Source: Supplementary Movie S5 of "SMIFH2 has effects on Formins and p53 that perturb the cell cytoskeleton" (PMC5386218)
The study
The authors treat cultured cells with SMIFH2, a small molecule used to block Formins (proteins that polymerise actin; several also bind microtubules), and follow the cytoskeleton over time. They also ask whether the tumour suppressor p53 matters for how cells respond.

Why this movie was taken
It compares microtubules in human U2OS cells with and without p53 knockdown during SMIFH2 treatment (25 µM is the paper's standard dose). Three panels, left to right: control shRNA (shControl), p53 shRNA #1 (shp53 #1) and p53 shRNA #2 (shp53 #2). Cells express mCherry-α-Tubulin, which labels microtubules and is shown here in grey; they also express the F-actin marker EGFP-LifeAct, not shown in this movie. Live confocal imaging of single basal sections, one frame every 20 min, 61 frames; the printed clock runs from 00:00 to 20:00 (hours:minutes). The exact moment of drug addition relative to the first frame is not stated. Images were corrected for photobleaching and minor drift. Scale bar 20 µm.

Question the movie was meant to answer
How do microtubules behave over time in SMIFH2-treated cells, and does this differ between control and p53-knockdown cells?

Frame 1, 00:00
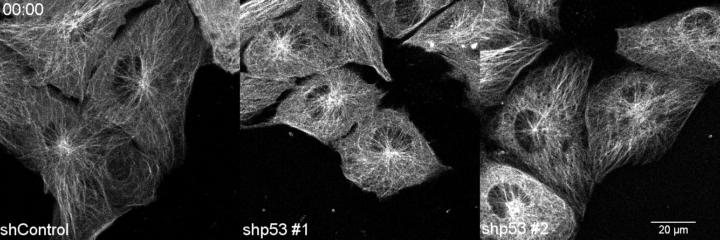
These U2OS cells are in interphase, and most hold a radial microtubule array. In such arrays the minus ends gather largely at the centrosome beside the nucleus, while the dynamic plus ends grow and shrink toward the cortex, supporting cell shape, organelle position and transport. In cells of all three panels mCherry-α-tubulin converges on a bright juxtanuclear focus, most likely the centrosome, and filaments fan from it to the cell margins. A small, dim control cell and the upper shp53 #2 cell are exceptions, with microtubules curving around the nucleus. The nuclei exclude tubulin and appear as dark ovals, some crossed by microtubules running beneath them in this basal section.

The cells are flat, well spread and in contact with neighbours. Smooth, inward-curving free edges, one lined by microtubules in an shp53 #1 cell, suggest that an unseen contractile actin cortex is pulling between adhesions. Formins couple these two systems: their FH2 domains assemble actin, and several formins also bind and stabilise microtubules. SMIFH2 targets FH2 activity, so the array could change directly or through lost actin support; off-target effects are also possible.

At 00:00 control and both p53-knockdown populations have comparable, intact networks, with no obvious collapse. Because the time of drug addition is not given, this is a starting state rather than a proven untreated one. Any p53-dependent difference must emerge later.

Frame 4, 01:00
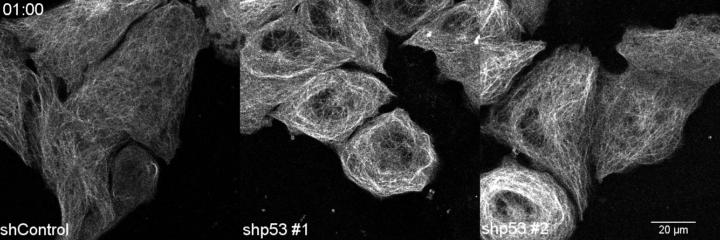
Within an hour the microtubules reorganise rather than depolymerise: filaments stay dense, but the radial order fades in all three populations. The lower shp53 #1 cell loses its sharp centrosomal focus by 00:20, draws in its pointed corner, and has a band of microtubules curving along its margin by 00:40; its neighbour follows by 01:00. A similar ring thickens in the lower-left shp53 #2 cell. Larger spread cells, control and shp53 #2, instead become fine, criss-crossed meshworks.

Probably, weakened actin support lets cell edges retract, and long microtubules meeting a closer cortex bend along it. Altered formin-dependent stabilisation or anchoring could contribute. Some centrosomes may simply have left the basal section, since the nuclear shadow also disappears in the large control cell.

So far the pattern follows cell shape more than p53 status. The small control cell already had curved perinuclear microtubules at 00:00, so not every starting array was radial.

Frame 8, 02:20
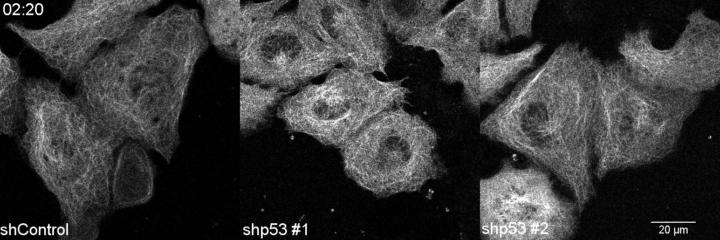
The microtubules keep remodelling without a general loss of polymer, and the early marginal bands prove transient. In shp53 #1, the bands of the lower and middle cells break up from 01:40 into a finer meshwork as their edges turn ragged and push slightly outward, while a tighter ring wraps the middle cell's nucleus. If the bands formed by bending against a retracted cortex, renewed protrusion would release them. Arrays also curve around the nucleus in the larger shp53 #2 cell and, more loosely, in controls, whose nuclear shadows return.

The lower-left shp53 #2 cell differs, being the first to lose resolvable filaments: its coarse ring fades into diffuse tubulin from 01:40, and its nuclear outline is gone by 02:20. Local disassembly into soluble tubulin, a changed optical level through the cell, or mitotic entry could each explain this; rounding and a spindle would support the last.

Control cells draw apart in places, opening gaps, probably as actin-based tension and adhesion become unbalanced. Retraction in controls and shared perinuclear curving still give no clear p53-dependent difference.

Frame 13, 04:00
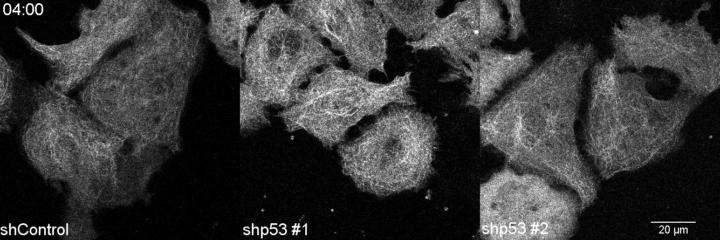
Microtubules are pulling back from cell borders while the networks behind them stay dense. From 02:40 a tubulin-free strip a few micrometres wide opens between the two large shp53 #2 cells. The F-actin movie of these same cells shows that strip filled with spiky F-actin and pierced only by small holes, so the cells have not parted; their actin-rich margins lie beyond the reach of microtubules. True gaps do open elsewhere: a hole appears between the right-hand shp53 #2 cell and its upper neighbour at 03:20 and grows, and in shp53 #1 holes crossed by thin, F-actin-containing bridges appear between cells. Probably, formin inhibition weakens junctional and stress-fibre actin, so some contacts fail and others remain at scattered attachments.

Contact loss is not general retraction: the upper shp53 #2 cell fills in its concave free edge, consistent with slackened cortical tension and formin-independent protrusion, perhaps Arp2/3-driven. The small control cell spreads into a dim, thin sheet from 03:00, and the left control cell rounds its tubulin outline but closes up against its large neighbour.

Perinuclear bands loosen into finer, tangled meshworks in several cells. The diffuse shp53 #2 cell stays spread without a visible spindle, making mitotic entry less likely. No consistent p53-dependent microtubule difference is evident yet.

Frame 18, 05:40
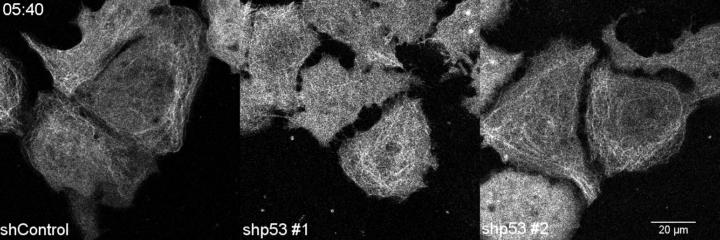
Microtubule arrays are now diverging between neighbouring cells: some lose resolvable filaments, others bundle them. In shp53 #1, the middle cell's curved perinuclear microtubules fade from 04:20 and its interior is diffuse by 05:00; filaments persist in its pointed end until 05:20, then dim as the tip broadens. The upper-left cell follows by 05:40. Depolymerisation into soluble tubulin fits, but their nuclear outlines fade too, so a changed optical level within each cell remains possible. The lower cell keeps a coarse perinuclear ring, which argues against defocus of the whole field.

In shp53 #2, straight microtubules along the right-hand cell's border at 04:40 give way to a circumferential array as its outline rounds. Its upper neighbour turns diffuse by 05:00, then retracts into a concave arc by 05:40. The large control cell also builds a marginal band from 05:00, consistent with microtubules bending along a weakened cortex, while the upper control cell's interior loses texture and keeps its clearest filaments toward its pointed corner. Filament loss is therefore patchy in every population and cannot be assigned to p53.

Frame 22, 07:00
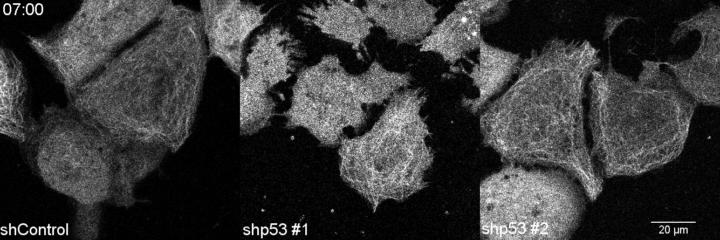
Loss of resolvable microtubules becomes plain in control cells. The upper-left control cell keeps filaments in its pointed corner until about 06:20, then turns largely diffuse by 07:00. Its lower neighbour's tubulin gathers into a rounded, diffuse body; the F-actin movie of the same cells shows a spread, actin-rich margin around it, so the cell has not simply rounded up. Thickening of the cell body could itself hide basal microtubules, so depolymerisation remains unproven.

In shp53 #1, the upper-left cell is already diffuse before it pulls away from 06:20, leaving frayed edges and thin bridges, probably retraction fibres at surviving adhesions. The upper shp53 #2 cell, diffuse since 05:00, also tears back, leaving threads to a stranded fragment. In other cells, microtubule disassembly releases GEF-H1, raising RhoA-driven contractility (PMC7399486), which would fit this order. Against that, SMIFH2 rapidly lowers traction force in fibroblasts (PMC8121067), so failing adhesion is at least as likely. The lower shp53 #1 cell keeps its filaments and extends upward.

The large control cell's marginal band loosens into a finer meshwork, while both large shp53 #2 cells keep dense arrays. Response still varies more between neighbours than with p53 status.

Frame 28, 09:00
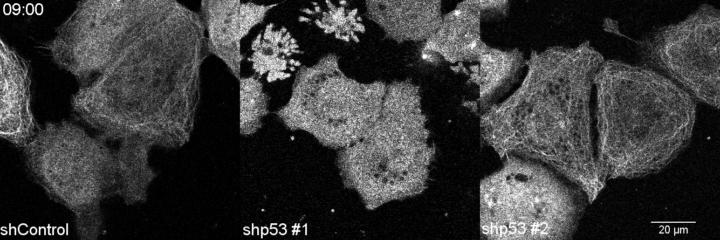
Microtubules disappear quickly in the lower shp53 #1 cell: its dense array thins by 07:20 and is almost entirely diffuse by 07:40. The cell stays flat with a sharp edge, which favours depolymerisation into soluble tubulin over a focus change. It also stays spread, extends upward and nearly closes the gap with its middle neighbour, so filament loss alone does not trigger retraction. This weakens the GEF-H1 explanation I offered at 07:00.

The upper shp53 #2 cell runs the other way. It re-extends from 07:20, and filaments reappear along its margin at 08:40 and around its nucleus by 09:00, the first clear sign that the loss can reverse.

The two upper shp53 #1 cells instead shrink into compact bodies with radiating fingers, probably retracting between surviving adhesions; cell death is possible but unproven.

Round tubulin-excluding bodies accumulate in the spread shp53 #1 cells and both left-hand shp53 #2 cells, often around the nucleus; they are perhaps vacuoles or swollen endosomes and suggest stress.

Both large shp53 #2 cells and the large control cell keep filaments, the right-hand shp53 #2 array becoming more circumferential. The upper-left control cell withdraws its corner by 09:00. Outcomes still differ within each population.

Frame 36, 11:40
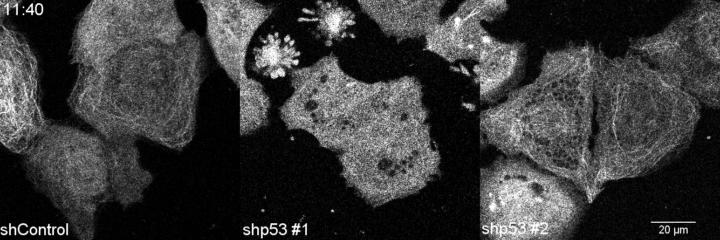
Microtubule loss remains a cell-by-cell outcome, and here it persists without retraction: both spread shp53 #1 cells stay diffuse, flat and broadly attached. The seam between them becomes hard to trace in tubulin by 11:40, but the F-actin movie of the same cells shows a continuous ruffled, actin-rich border there, so they overlap or abut rather than fuse. Their tubulin-excluding bodies become fewer and larger, as merging or swelling vacuoles would. The two retracted cells above condense further as their fingers shorten.

In the left-hand large shp53 #2 cell, vacuole-like bodies crowd around the centre by 10:00–10:40, confining microtubules to strands between them. Denser filaments return by 11:20, so this was either reversible remodelling or a shift in optical level. Its right-hand neighbour stops rounding, becomes angular and closes the gap to the cell above, which keeps the filaments it regained.

The large control cell yields ground along its border with its diffuse upper neighbour, where F-actin ruffles suggest that the neighbour is advancing over it, and wraps microtubules around its nucleus and margin. Large vacuoles look commoner in knockdowns, but filament retention still does not track p53 status.

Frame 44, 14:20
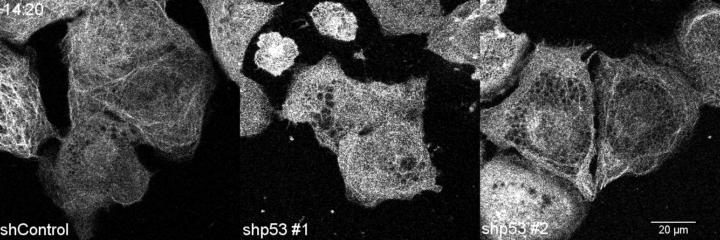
Control cells now regain filaments and contact, as the upper shp53 #2 cell began to do by 09:00. The formerly diffuse upper control cell shows a fine network by 13:20, with filaments along its large neighbour's border by 14:20. The lower control cell closes its gap with the large cell by 12:40, though it stays mostly diffuse and shows small vacuole-like bodies. Regrowth from soluble tubulin would fit: other work describes cycles of depolymerisation and repolymerisation after a single 25 µM dose and attributes them to breakdown of the inhibitor (PMC10218792). Adaptation is also possible, and a flatter basal region could bring filaments back into view.

The spread shp53 #1 cells stay mostly diffuse as their vacuole-like bodies cluster, and their seam becomes visible again as the lower cell rounds. Above them, the retracted cells change from fingered to broader, lobed bodies around 14:00; limited respreading or blebbing could explain this, so viability remains uncertain.

Vacuoles again crowd the left-hand shp53 #2 cell, while its right-hand neighbour keeps perinuclear arrays and the upper cell gathers a bright perinuclear ring from 13:40. Recovery in control and knockdown #2 cells argues against a simple p53 rule.

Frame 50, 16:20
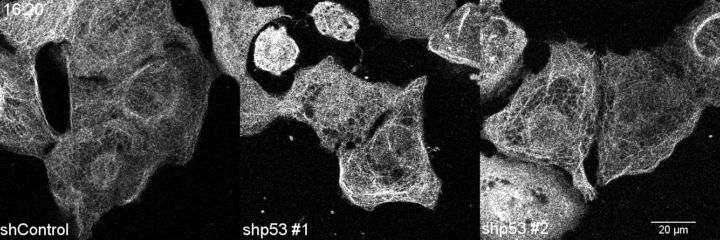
Microtubule recovery now reaches the deeply depleted shp53 #1 cells. The lower one, diffuse since 07:40, regains filaments from 14:40, and by 15:40–16:20 they encircle its nucleus and line its margin. It was already flat, which favours regrowth from its soluble tubulin over a focus change. Its lower edge becomes concave and a gap opens along its seam with the middle cell. A thin F-actin line follows that concave edge in the movie of the same cells, but no stress fibres cross the cell, so cortical tension is probably only partly restored. The middle cell recovers far less, with only faint texture by 16:20.

In controls, the lower cell builds a perinuclear ring from 15:40 and flattens against its neighbours. Smooth, microtubule-lined edges frame the remaining gap, consistent with restored tension. The left-hand shp53 #2 cell replaces its vacuole-crowded pattern with a dense network, while its lower neighbour stays diffuse.

Waning inhibition or adaptation could explain this, but recovery is uneven: the two retracted shp53 #1 cells remain compact. Timing still varies by cell rather than clearly with p53.

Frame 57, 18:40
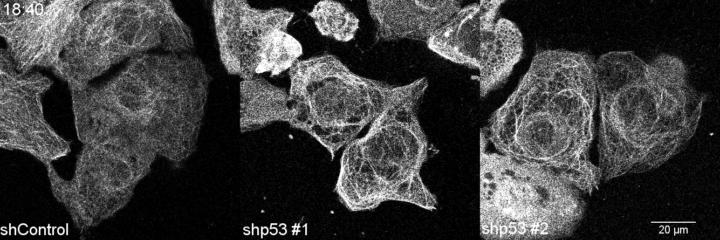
The middle shp53 #1 cell now rebuilds its microtubules, later than its lower neighbour. Texture sharpens around its nucleus at 17:00, and by 18:00 dense filaments encircle the nucleus and line the margin. Its poor recovery at 16:20 was therefore a delay. Both cells now have pointed corners and inward-curving edges around a cleft, consistent with regrown microtubules and some returning cortical tension. One compact cell above turns angular by 18:00, which hints at respreading.

In the right-hand shp53 #2 cell, microtubules gather into a perinuclear ring by 17:00 that tightens as the nuclear outline clears. Its upper neighbour does the reverse: its bright ring fades, it is largely diffuse by 18:20, and it withdraws within the next 20 minutes. The F-actin movie of the same cells shows actin-rich fibres left across the vacated area, radiating from the rounded lobe at its edge, so the lobe is most likely the retracted cell itself. Filament loss again precedes retraction, though causation is unproven.

Among controls, the large cell's ring dims and shrinks within a finer meshwork as a cleft widens above it, while the upper cell gains filaments. Recovery is neither uniform nor restricted by p53 knockdown.

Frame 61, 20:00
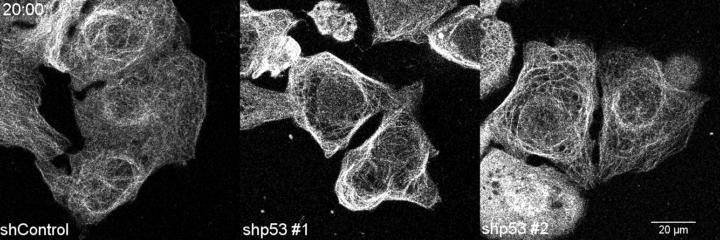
By 20 h most spread cells in all three populations hold filamentous microtubule arrays again, now organised as perinuclear rings and marginal bundles rather than the radial fans of 00:00. The lower control cell, faint at 19:00, rebuilds a ring by 19:20 that is dense by 20:00, and the upper control cell strengthens its own while closing most of the cleft with its large neighbour. That large cell keeps only a small perinuclear ring within a fine, partly diffuse meshwork.

The middle shp53 #1 cell bundles microtubules along a straightening margin as its peripheral vacuole-like bodies become less distinct, consistent with recovery from stress and some renewed tension at the edge. Both large shp53 #2 cells keep rings; in the F-actin movie the right-hand one also regains long actin bundles. Their lower neighbour remains diffuse and vacuolated, and a gap opens beside it, while the collapsed upper neighbour stays a rounded lobe.

Filament loss was therefore often reversible, probably through waning inhibition or adaptation. No consistent p53 dependence emerges from these few cells, and without an untreated series SMIFH2 causation cannot be isolated here.

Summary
Interphase U2OS microtubules normally radiate from the centrosome toward an actin cortex that sets cell shape and tension. Formins assemble that actin, and several also stabilise microtubules. At 00:00 most cells in all three populations held radial networks. By 01:00 the filaments had become meshworks or curved around nuclei and margins while staying dense, so in most cells reorganisation came before loss. By 04:00 microtubules had pulled back from actin-filled borders, and true gaps had opened between some cells.

Single cells then turned diffuse at very different times: the lower-left shp53 #2 cell by 02:40, the upper shp53 #2 cell by 05:00, two shp53 #1 cells by 05:40, the upper control cell by 07:00 and the lower shp53 #1 cell by 07:40. Depolymerisation into soluble tubulin is the likely cause, especially where cells stayed flat, though one basal section cannot prove it. Both large shp53 #2 cells kept filaments throughout.

Filaments returned in the upper shp53 #2 cell by 09:00, although it lost them again and collapsed by 18:40. They returned in the upper control cell from 13:20, in the lower shp53 #1 cell from 14:40 and in its middle neighbour from 17:00. By 20:00 most spread cells had rings and marginal bundles. Waning inhibition is the likely reason: other work attributes such cycles after one 25 µM dose to breakdown of SMIFH2 (PMC10218792).

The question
The movie answers the question partly. Microtubules first lose radial order (00:00 to 04:00), then many cells lose resolvable filaments (02:40 to 09:00), and most spread cells later rebuild non-radial arrays (14:20 to 20:00). The p53 comparison shows no consistent difference: control, shp53 #1 and shp53 #2 cells all lose and regain filaments, while the large shp53 #2 cells retain them and their lower neighbour stays diffuse for some 18 h. Compact, retracted cells appear in both knockdown panels and not in the control panel, but they are few. The authors' caption to the F-actin movie of the same cells reports no lamellipodial protrusions in either knockdown line, so a p53 effect may lie in actin rather than microtubules. With a handful of cells per panel, no untreated series, no visible knockdown level and an unstated drug-addition time, a modest p53 effect or SMIFH2's specific contribution cannot be judged.

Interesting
Recovered microtubules encircle nuclei instead of restoring the starting asters (20:00). Regrowth may use non-centrosomal sites, or a changed cortex may bend the filaments. I am confident of the pattern but not the cause. EB3 comets with γ-tubulin and a centrosome marker, during treatment and washout, would separate these.

Tubulin-excluding bodies build up around 09:00, crowd some cells at 14:20 and become less distinct in several recovering cells. They could be swollen endosomes, macropinosomes or other vacuoles, signalling reversible trafficking stress. I am fairly sure they exist and unsure of their identity. Dextran uptake with Rab5, Rab7 and LAMP1 markers would identify them.

Spread shp53 #1 cells stay flat for hours without resolvable filaments, while their upper neighbours shrink into fingered bodies (09:00) and the upper shp53 #2 cell collapses soon after going diffuse (18:40). Residual adhesion or contractility may decide the outcome; SMIFH2 also inhibits myosins and lowers traction forces in fibroblasts (PMC8121067). My confidence is moderate to low. Z-stacks, tubulin fractionation, paxillin and phospho-myosin imaging, a death reporter and formin-specific knockdown would test this.

